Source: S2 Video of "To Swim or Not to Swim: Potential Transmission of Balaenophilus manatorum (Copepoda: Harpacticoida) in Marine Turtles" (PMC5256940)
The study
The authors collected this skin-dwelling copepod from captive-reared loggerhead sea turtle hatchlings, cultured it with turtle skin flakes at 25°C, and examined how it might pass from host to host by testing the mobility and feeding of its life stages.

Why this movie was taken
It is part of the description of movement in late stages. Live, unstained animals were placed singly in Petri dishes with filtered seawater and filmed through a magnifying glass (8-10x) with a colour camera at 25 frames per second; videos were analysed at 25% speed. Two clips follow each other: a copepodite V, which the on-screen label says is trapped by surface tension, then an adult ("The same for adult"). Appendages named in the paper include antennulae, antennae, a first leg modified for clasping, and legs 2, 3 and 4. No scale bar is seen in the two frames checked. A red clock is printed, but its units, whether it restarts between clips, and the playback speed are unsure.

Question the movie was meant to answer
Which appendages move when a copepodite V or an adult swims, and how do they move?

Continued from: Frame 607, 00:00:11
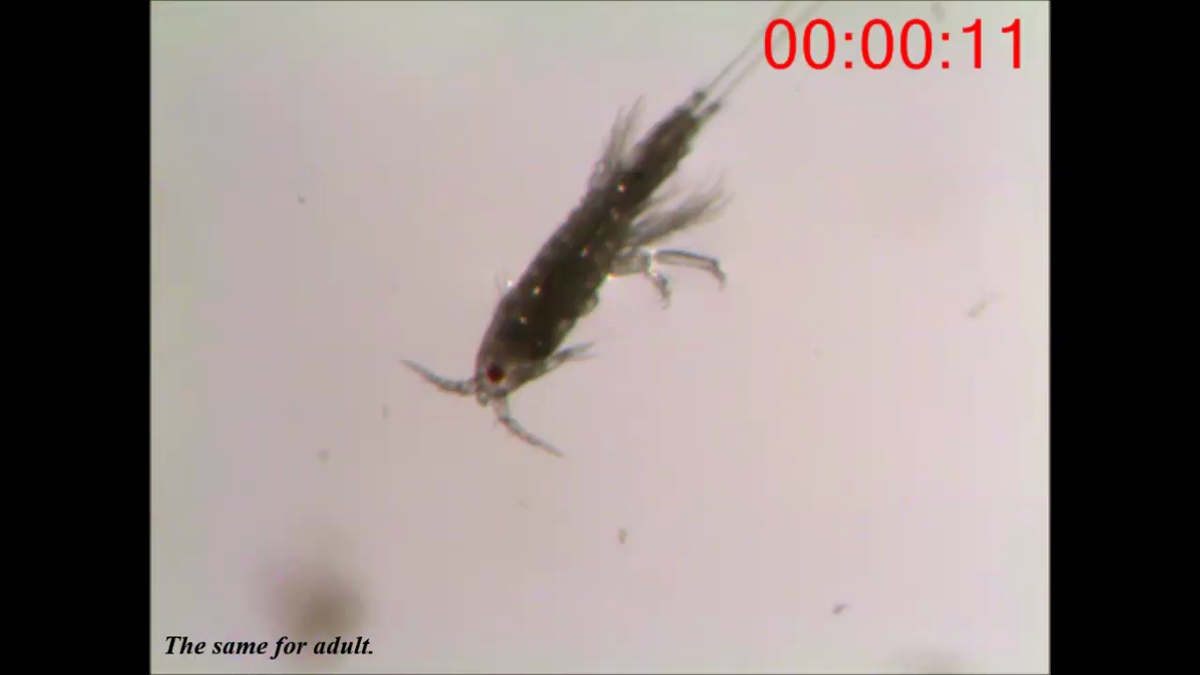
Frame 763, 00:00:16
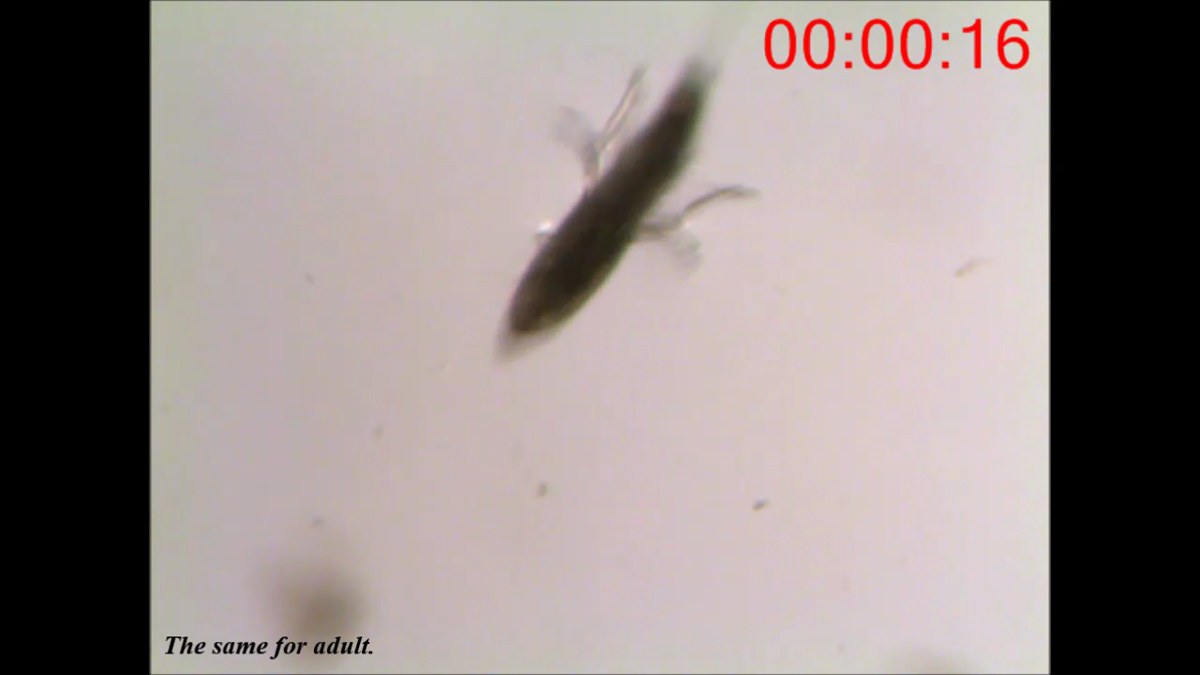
The adult kicks repeatedly but gets nowhere: relative to drifting debris, it jerks backward about a quarter of a body length, partly recovers, slips back again and ends with no clear forward gain. It works in bouts separated by short rests. At the start of several bouts the antennules are folded against the head and the setal fans, probably legs 2 to 4, are gone from the flanks, while the clasping legs still stand out; next the clasping legs swing and blur, and the fans reappear. So antennules and fans move nearly together, and the clasping legs partly separately. In the rests one or both antennules swing out again, so they beat rather than stay folded.

During the strongest kicks the whole body looks shorter by up to about 30%, probably because trunk muscles bend it, or pitch it, out of the plane of view. Surface tension may be holding the animal, or return strokes may cancel the power strokes; the sampling cannot separate these.

As the animal rolls more level, the hidden clasping leg appears. Both clasping legs are two-branched and swing as a pair from swept back to nearly straight out, so this gripping leg also moves during swimming attempts.

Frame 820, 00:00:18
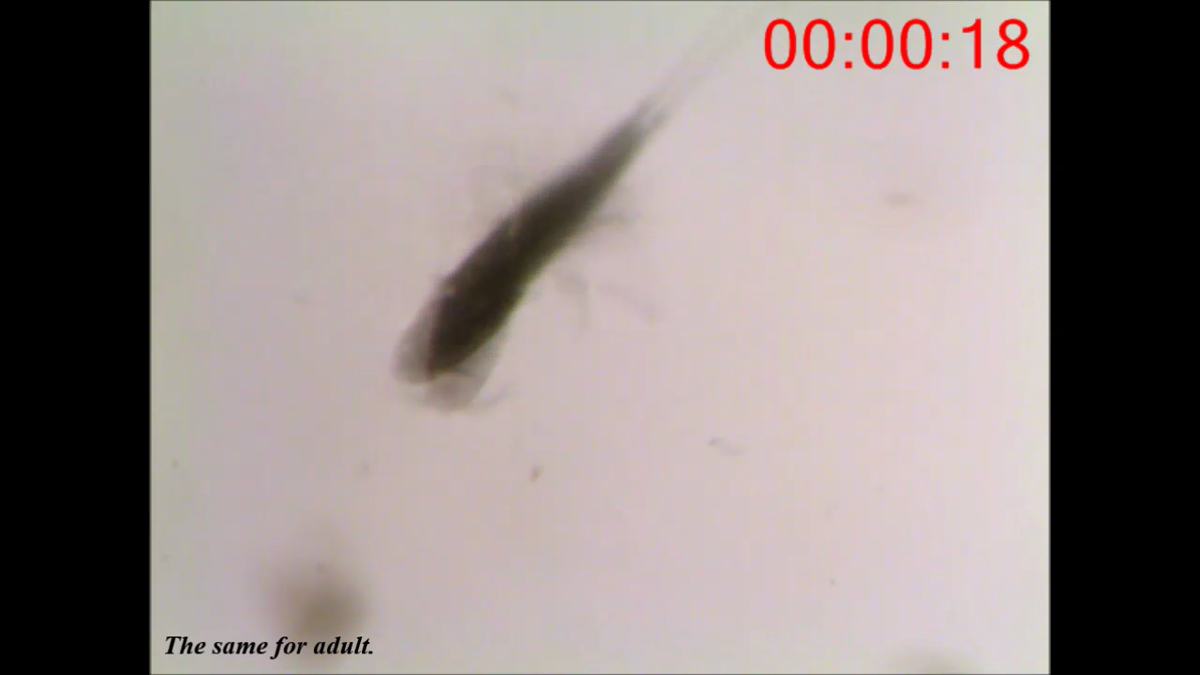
The adult keeps rowing and now makes slight headway: it slips back a little, then moves forward unevenly, ending about a fifth to a quarter of a body length ahead of the drifting debris. It still alternates rests with kicks in which the antennules fold, the fans vanish from the flanks and the body shortens in view, by up to about 30%, before lengthening again. Weak, partly cancelled strokes, or drag from the surface film, could explain the poor progress.

Both two-branched clasping legs stay outstretched in most views, one briefly hidden as the animal probably rolls. Behind them, the fans (probably legs 2 to 4) change from slim and folded back to bristling on both flanks, then narrow again, supporting a beat partly separate from the clasping legs.

Short rods, probably the swept-back antennules or the antennae, show beside the head in the rests and vanish in the kicks, so these head appendages probably beat too. The heading swings repeatedly by 20 to 30 degrees, and finally the head smears into overlapping outlines, indicating a fast swing, from trunk flexion or uneven thrust.

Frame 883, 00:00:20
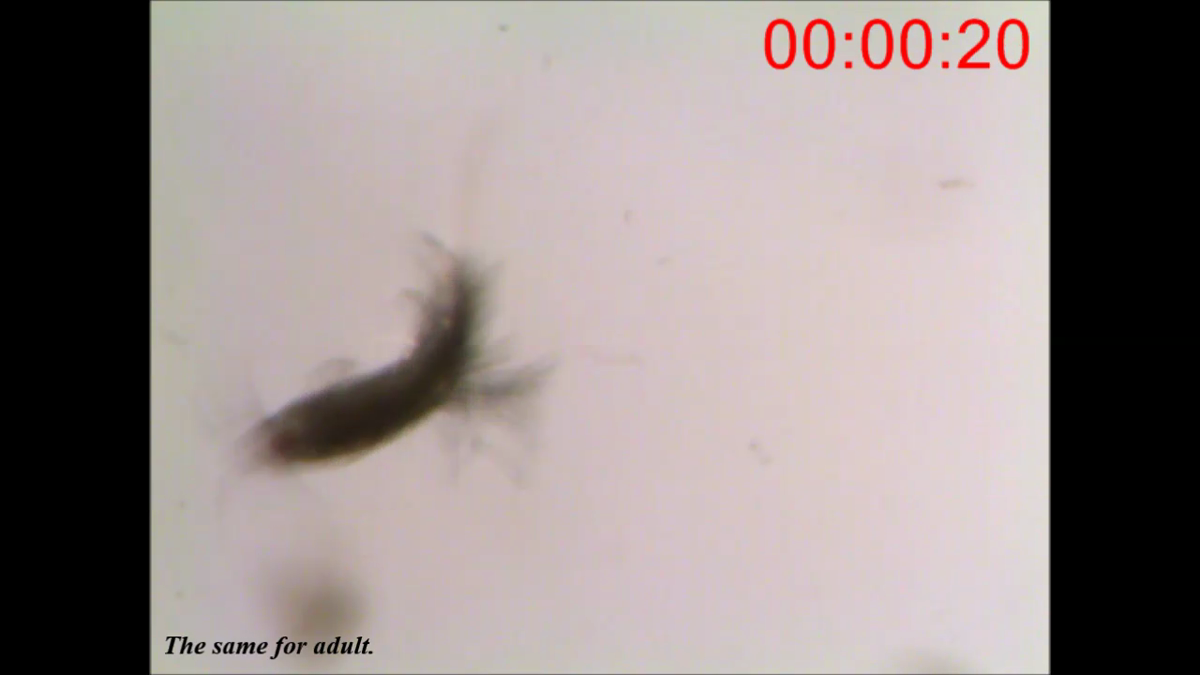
The adult now swims effectively, gaining roughly half a body length on the drifting debris, so its earlier poor progress was not a fixed limit. Its advance is uneven: a forward surge of about a third of a body length, a hold with slight slip backward, then another run of strokes. The surge carries it from swept-back antennules to a spread posture; this fits a power stroke by the legs, although the stroke itself falls between views.

During the hold, the antennules stand out at the head, with the two-branched clasping leg and bristly fans (probably legs 2 to 4) out on the flanks. As swimming resumes, the clasping leg and fans blur and reappear outstretched roughly together, weakening my suggestion that they keep separate time. The antennules remain visible when the legs blur. This rowing with antennules spread carries the animal forward, whereas the earlier kicks with antennules folded did not.

The trunk finally bends sharply and the head turns. The fan is larger on the outer side, so flexion, perhaps with uneven thrust, probably steers.

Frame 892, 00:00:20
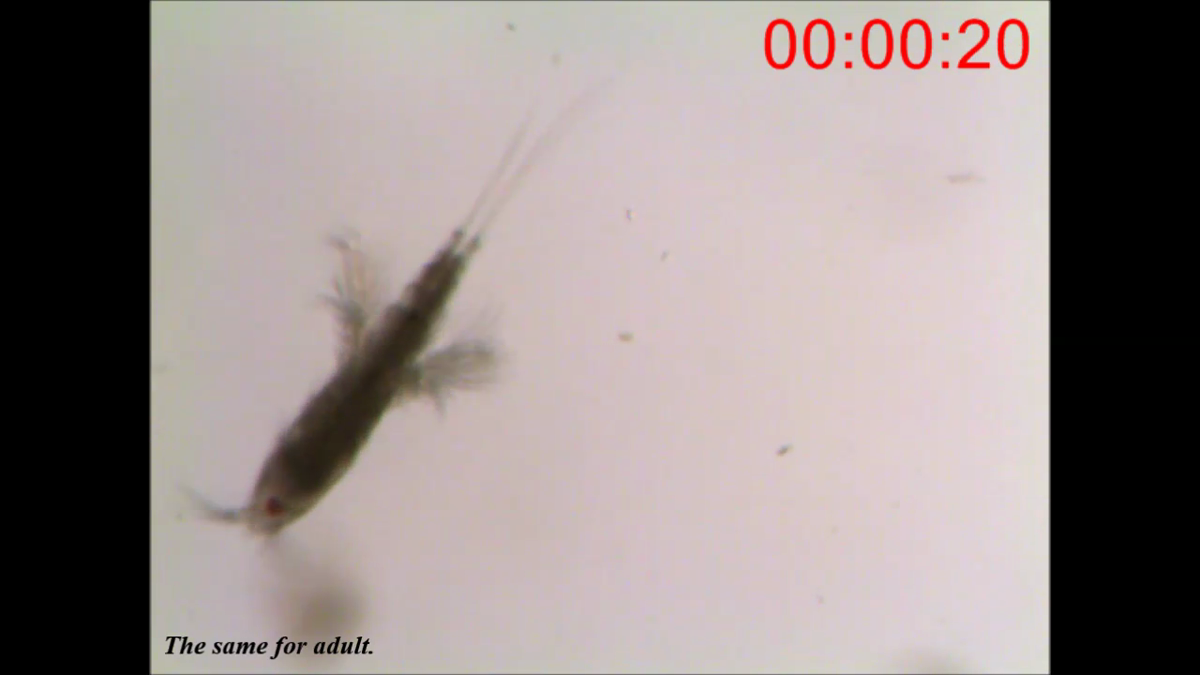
The adult straightens out of its sharp bend and settles into a spread posture, a recovery between strokes more than a forward surge. Its head swings about 30 degrees away from the concave side while the tail end hardly shifts and the trunk gains little ground. Trunk muscles are probably relaxing on the bent side or contracting on the opposite one, so part of the earlier head swing was a passing flexion and not a lasting turn. A particle behind the animal, first streaked by fast motion, slows to a drift, fitting a leg-driven wake dying away.

The two-branched clasping leg stays out on one flank with its hooked tips clear, while the fan on the other, probably legs 2 to 4, broadens as its setae spread. That again favours partly separate timing. Both antennules first stand out; one then blurs and drops from view while the other remains extended, so left and right antennules need not move together, unless slight rolling hides one.

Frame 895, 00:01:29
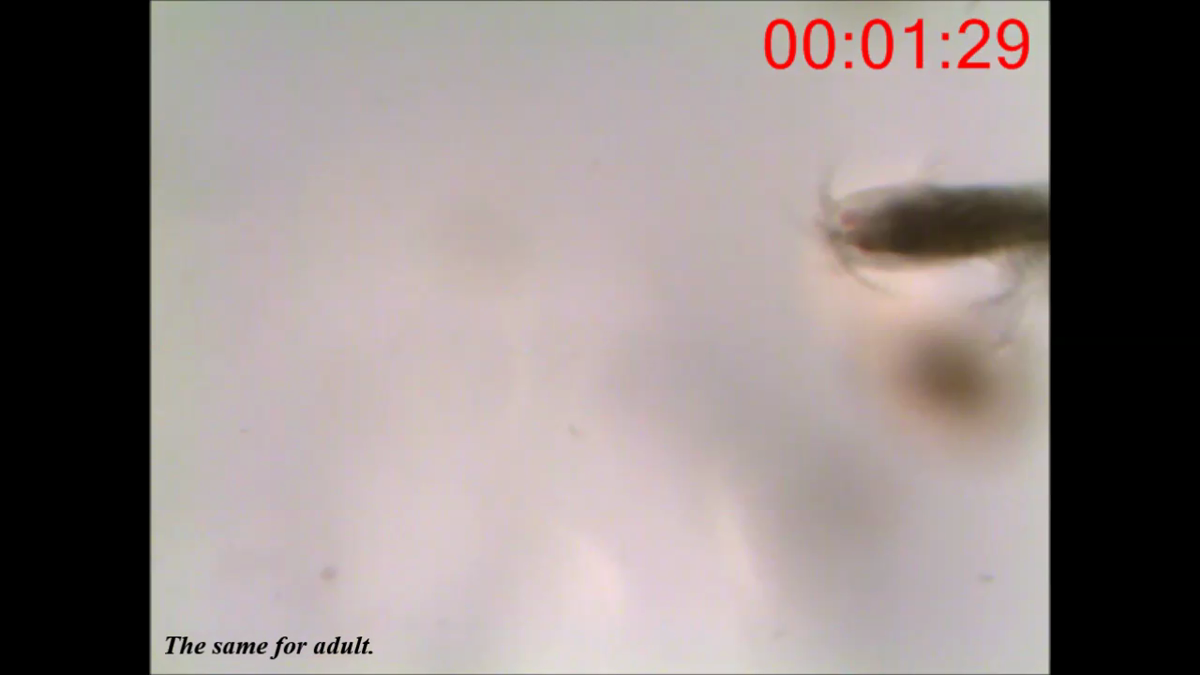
The adult is at a slow point in its beat or a pause, since its fine head appendages look sharp, but this is a new episode after a long clock gap. How it got here, its speed, and whether it is the same adult cannot be told.

One long, slender head appendage, probably an antennule, curves back along the flank in a smooth arc. On the other side, a shorter one projects outward near the tip of the head. The antennules may be out of step, or a slight roll may be foreshortening one. The swept-back arc fits the earlier view that adult antennules move between spread and folded positions, though drag could also bend it. Shorter projections around the front of the head are probably antennae or mouthparts.

Farther back, a thin, curved limb stands off the flank, probably a branch of the two-branched clasping leg. The rear trunk and most of its setal fans are out of view, so leg timing and thrust cannot be judged.

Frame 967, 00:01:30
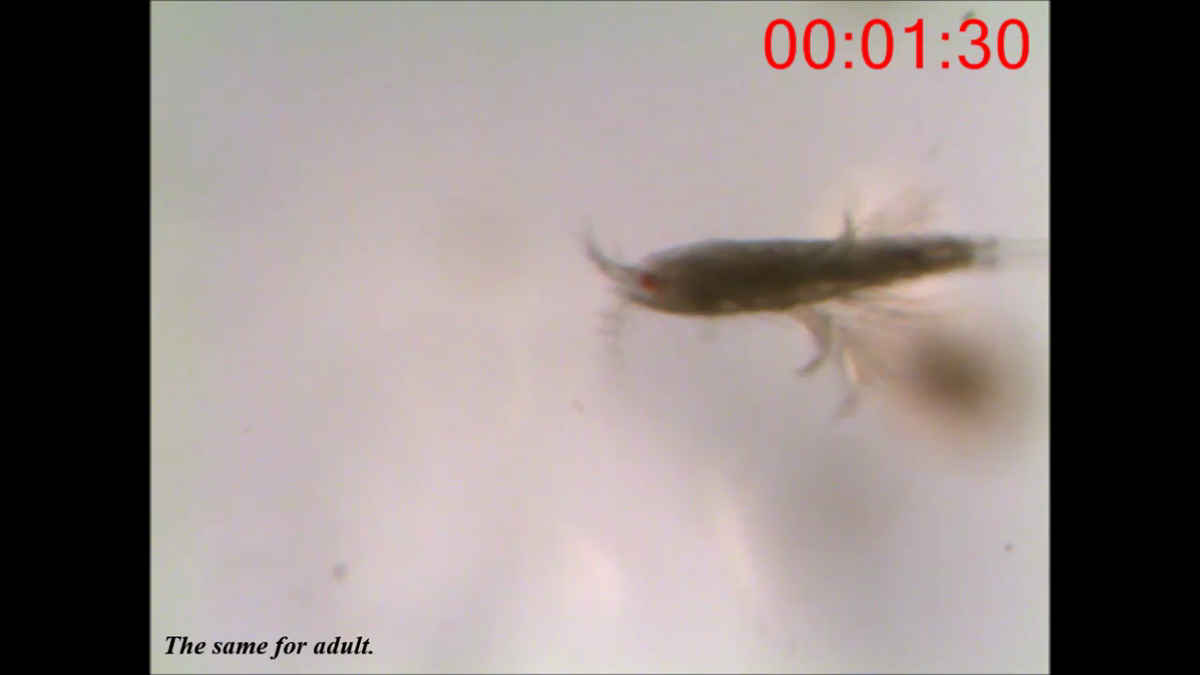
The adult resumes rowing, gaining about 0.6 body lengths on the drifting debris. Its antennules unfold early from swept back to spread and then stay largely spread, including after the largest advance; one blurs and trails partly back while the trunk is bent. So the antennules move during rowing but do not fold fully with each stroke in these views, although a fast beat could be missed.

The trunk flexes, holds the bend with limbs splayed on the concave side, then straightens, probably by a shift in contraction between opposing trunk muscles. With the straightening comes the biggest surge, leaving the setal fans swept backward on both flanks. The hooked limb then stands out again while progress slows, which fits a power stroke followed by recovery.

This two-branched limb leaves near mid-trunk, immediately ahead of the fans. Despite lying far back, it is probably the clasping first leg, since leg 1 of this species carries claws on both branches (PMC10383839).

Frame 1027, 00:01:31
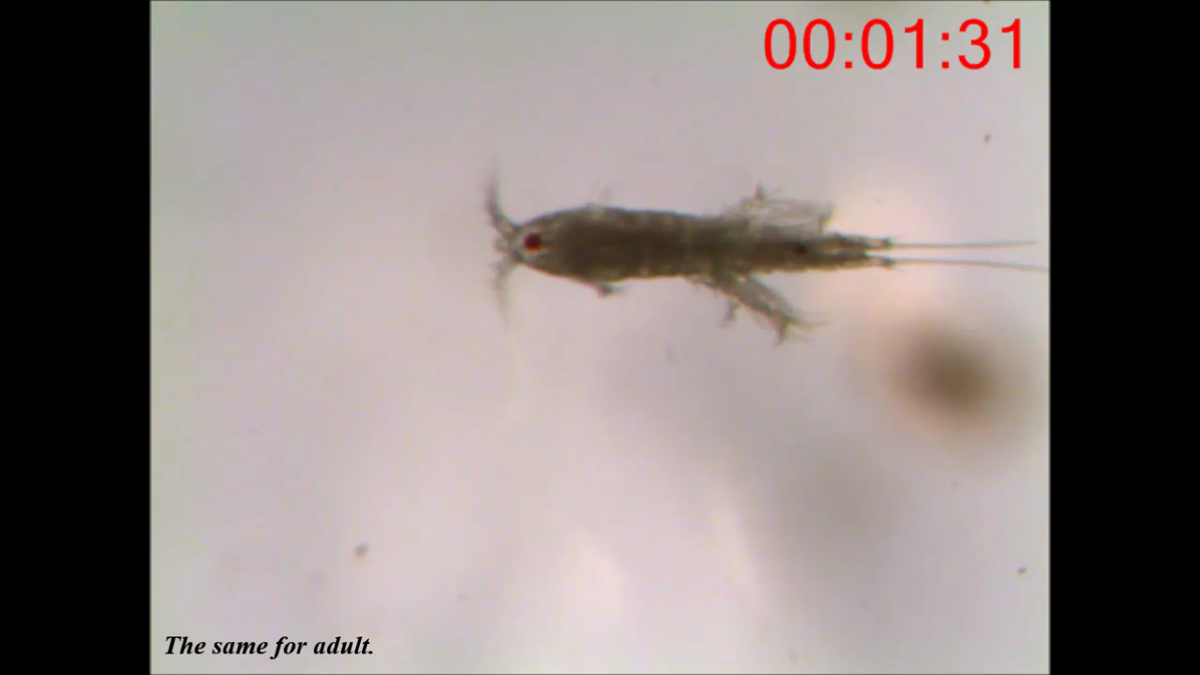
The adult makes one short burst of rowing and then settles, gaining about 0.4 body lengths on the drifting debris, most of it in the first half. The trunk bends as limbs blur on both flanks, fitting paired legs beating with trunk flexion, then straightens over several views as progress fades.

As the animal slows, the hooked limb and setal fan on one flank sharpen, swing rearward and narrow together into a bundle. This late folding gives almost no thrust, so it is probably relaxation or slow repositioning rather than a power stroke. The clasping first leg and the swimming legs behind it can thus be folded away together.

A separate slender limb flicks out from the front third of the trunk early on, and a short, hooked projection later stands off the opposite flank there. These are probably maxillipeds, whose last segment is hook-shaped in this species (PMC10383839). The antennules stay spread, blurring during the bend.

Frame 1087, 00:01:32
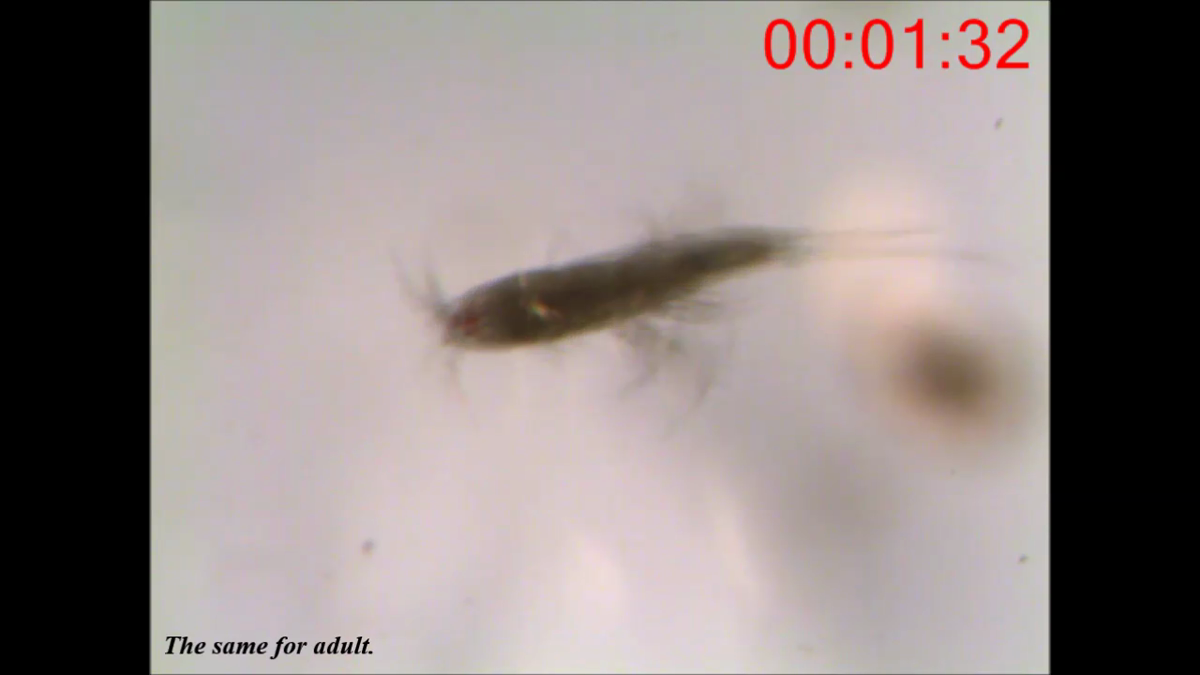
The adult goes from a near-pause into renewed rowing, advancing about a quarter of a body length on the drifting debris. It first creeps forward with its legs folded, then the limbs blur and the hooked, two-branched clasping leg reappears almost perpendicular to the trunk. The setal fan behind it still points rearward, so the bundle seen last time has separated. The clasping leg and the swimming legs are successive limbs, free to move partly independently; bringing the clasping leg forward may be readiness for a stroke.

The trunk bends toward the side where that limb is exposed, turning the head by about 20 degrees. The animal glides on in this posture; then the limbs blur again, the trunk straightens and the largest advance follows. This repeats the earlier link between straightening and thrust, although the stroke itself is not resolved.

The short front projection, probably a maxilliped, stays tucked as the first beat begins, suggesting little role in propulsion. The antennules remain spread in every view, though smeared during the beats, giving no sign that they fold before the legs.

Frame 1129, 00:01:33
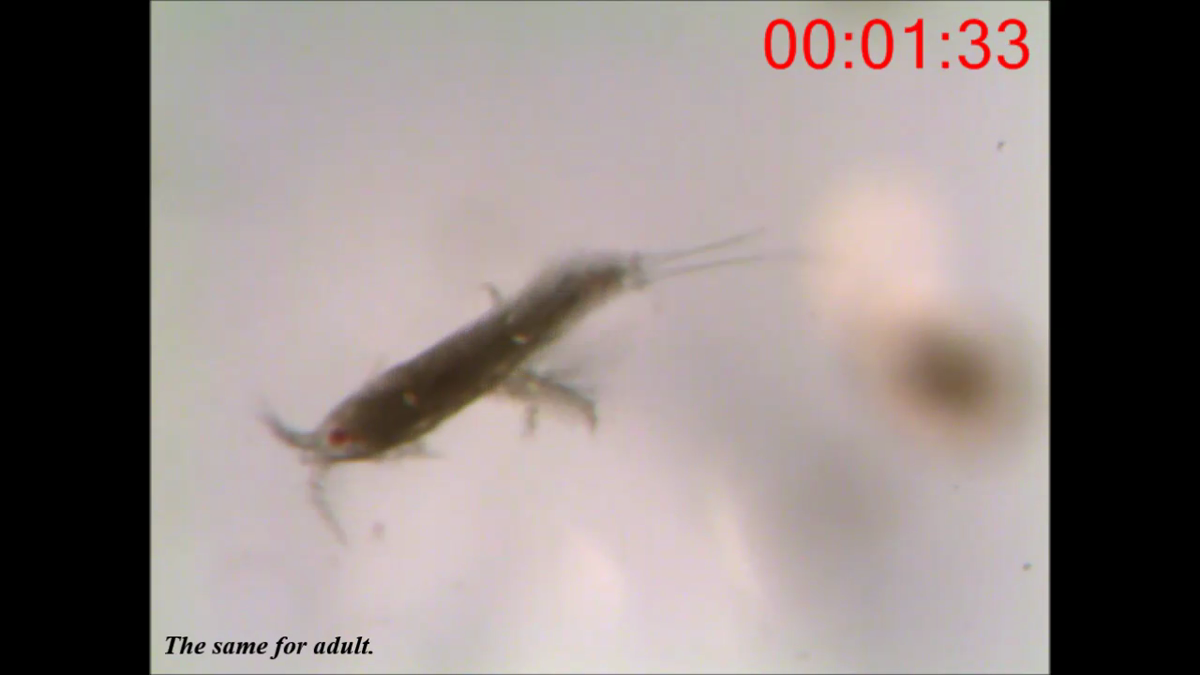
The adult rows through at least two bursts and gains a little under half a body length on the drifting debris. The limbs blur first, then the trunk curves toward the flank where the legs are more exposed, and the largest advance comes with this bending. A second surge accompanies straightening at the end, so my earlier link between thrust and straightening was too narrow: the legs probably drive the animal, while trunk muscles mainly steer. After straightening, a turn of roughly 15 degrees remains.

The hooked limbs appear on both flanks near mid-trunk, supporting a left and right pair of clasping first legs. They end pulled in and sharp, with the setae of the legs behind bundled against them, fitting the end of a stroke or a pause.

The front projection, probably a maxilliped, stands out before each surge and is less visible afterward, so it may move with the rowing more than I suggested, though rolling could expose it. One antennule also sweeps back beside the head and then re-extends, while the other stays out.

